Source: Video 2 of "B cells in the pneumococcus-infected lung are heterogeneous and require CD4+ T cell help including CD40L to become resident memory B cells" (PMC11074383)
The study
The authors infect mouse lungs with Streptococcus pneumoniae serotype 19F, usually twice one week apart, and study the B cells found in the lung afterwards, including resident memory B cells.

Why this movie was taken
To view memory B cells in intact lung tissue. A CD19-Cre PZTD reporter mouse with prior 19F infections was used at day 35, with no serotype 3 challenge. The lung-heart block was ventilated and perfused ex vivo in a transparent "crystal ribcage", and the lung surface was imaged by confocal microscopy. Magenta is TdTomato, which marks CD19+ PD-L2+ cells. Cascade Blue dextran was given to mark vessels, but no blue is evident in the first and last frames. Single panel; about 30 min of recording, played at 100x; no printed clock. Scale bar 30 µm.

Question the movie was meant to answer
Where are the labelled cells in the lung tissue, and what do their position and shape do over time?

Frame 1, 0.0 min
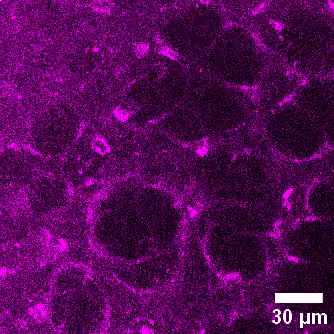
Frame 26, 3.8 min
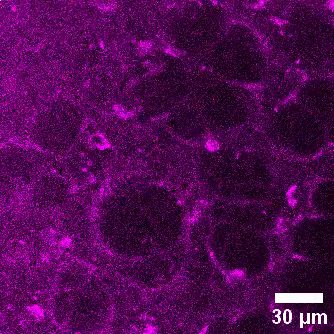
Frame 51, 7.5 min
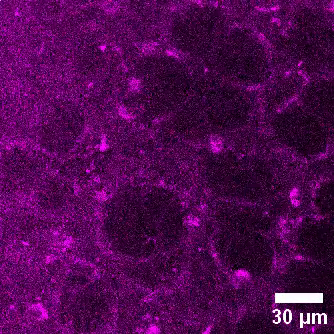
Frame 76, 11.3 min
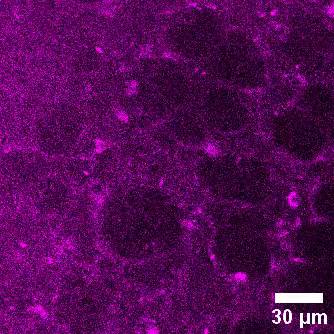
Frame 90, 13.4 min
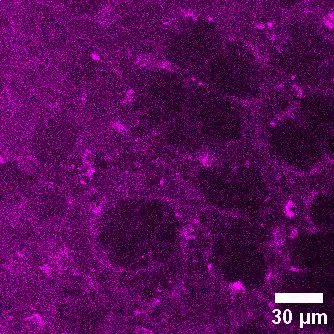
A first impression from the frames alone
A faint labelled body glides about 15 µm along an airspace margin, then brightens and stops. Seen: while neighbouring cells shift only a few µm with the tissue, a loose, faint body moves along the alveolar margin, mostly between 4.4 and 5.7 min (about 10 µm/min by the notes), and ends as a compact, brighter body. This is the fastest independent movement in a field of otherwise sessile cells. Inference: a resting lung memory B cell can switch briefly from parked to crawling without renewed antigen. Brightening at arrest may mean rounding up or coming into focus. The cell could also be moving inside a capillary.

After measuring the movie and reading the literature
One labelled lung cell crawls, then stops
In a resting mouse lung that had recovered from pneumonia, one faintly labelled cell-sized body slid about 20 µm along the wall of an air sac while five brighter neighbours stayed near their places, then became compact and bright and stopped.

This is one body, in one event, in one of four movies. Its identity, its exact compartment and the cause of its movement are untested: no unlabelled control, vessel signal or depth stack is available for this field.

What is seen is clear. In the unchallenged, pneumococcus-experienced lung, a faint, loose, cell-sized body lies along the upper-left margin of an alveolus, slides down it, and ends compact and bright. With the tissue registered and the body's area masked out, it moved 13.3 µm in frames 28-40, while landmark cells A-D moved 0.1-1.3 µm. A kymograph shows that it was already advancing from about frame 8 at roughly 2.6 µm/min, sped up in frames 30-35, then slowed and parked, about 22.6 µm in all.

Could two cells have faded out and in? Fitting each frame as a mixture of the start and end images leaves a large unexplained signal at the midpoint in frames 30-38, and little in other frames. A swap is therefore unlikely.

Several measurements go against a clean reading. The fast leg coincides with a brief tissue jolt of about 1.4 µm. At frames 31-32 the tracked peak jumps about 5 µm and the body's signal dips, so the nominal 12 µm/min should not be relied on; five neighbouring cells show no such dip. A dim streak was present at the end site from the start. A broader tracker also gave large apparent moves on faint texture, so this body cannot be called the fastest object in the field. Brightening is real relative to fading neighbours, but rounding up and refocusing cannot be told apart.

The movement is confirmed; the switch from parked to crawling is not. No parked phase precedes it: acceleration followed by arrest is what is shown. A memory B cell is plausible from the reporter, but a crawling macrophage (reported means 0.5-1 µm/min), a cell in one of the capillaries lining alveoli (Figure 9F), or a local fold shift remain open.

A screen that recovered this event gave no comparable glide among eight top candidates viewed from the other three movies; weaker hits were not viewed. The source paper reports largely stationary cells with extensions and retractions, and no tracks were found. Influenza work reports slow, probing resting memory B cells and occasional low-to-high transitions after rechallenge. What is left as new is one probable bout without challenge, a single example of a familiar behaviour.

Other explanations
1. Two cells fading out and in (about 7%). For: dim streak at the end site, intensity dip at frame 32. Against: swap test residual +18 to +44 at the midpoint versus -11 to +10 otherwise; continuous approach from frame 8.
2. Passive displacement by a septal fold opening, ventilation or alveolar recruitment (about 15%). For: jolt coincides with the fast leg; alveolus dark area rose about 8% (1399 to 1509 µm²). Against: the tissue returned and the body did not; adjacent cell A stayed fixed; movement began before the jolt. A local fold out of plane cannot be excluded.
3. Active crawling by an alveolar macrophage or other leukocyte (alternative identity, about 20%). For: septa and background also show in magenta, and I found no unlabelled control. Against: reported macrophage means are 0.5-1 µm/min, though means do not exclude bursts; size matches neighbours, which are themselves not proven B cells.
4. Crawling inside a capillary (alternative location, about 15%). For: Figure 9F shows alveolar margins lined by dextran-filled vessels. Against: nothing direct; free flow is excluded by speed, intravascular crawling is not.
5. Drift, bleaching, repeated frames: rejected; the body is visible in unfiltered single frames.

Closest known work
Nearest: PMC9044924 (opened, passages read; influenza, lung explants, two-photon). Same: resting alveolar memory B cells move slowly over short distances and probe alveolar walls; after rechallenge mean speed doubles and cells are 'occasionally' seen passing from low to high motility. Different: that transition is described after rechallenge and in influenza. Left as new: one bout without challenge in a pneumococcus-experienced, ventilated and perfused lung. Its velocity plots could not be viewed, so resting bouts may already be in them.
PMC11044945 (opened, passages): restates that memory cells speed up on rechallenge; no resting bout found.
PMC12594175 (opened, passages): alveolar macrophages crawl at about 0.5-1 µm/min, rising after particles.
PMC11074383 (source, opened): stationary plus probing.

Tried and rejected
Chained registration accumulated drift error and was replaced by masked-reference registration. A blob tracker across all movies did not list this event among its top nine, so its null was discarded. A tile-warped screen returned nothing; a simpler one recovered the event. A 54-seed centroid tracker wandered on faint texture, so it cannot rank the body against faint objects. The two-cell swap was tested and disfavoured. A dip of all cells in focus at the jolt was looked for and not seen in five cells.

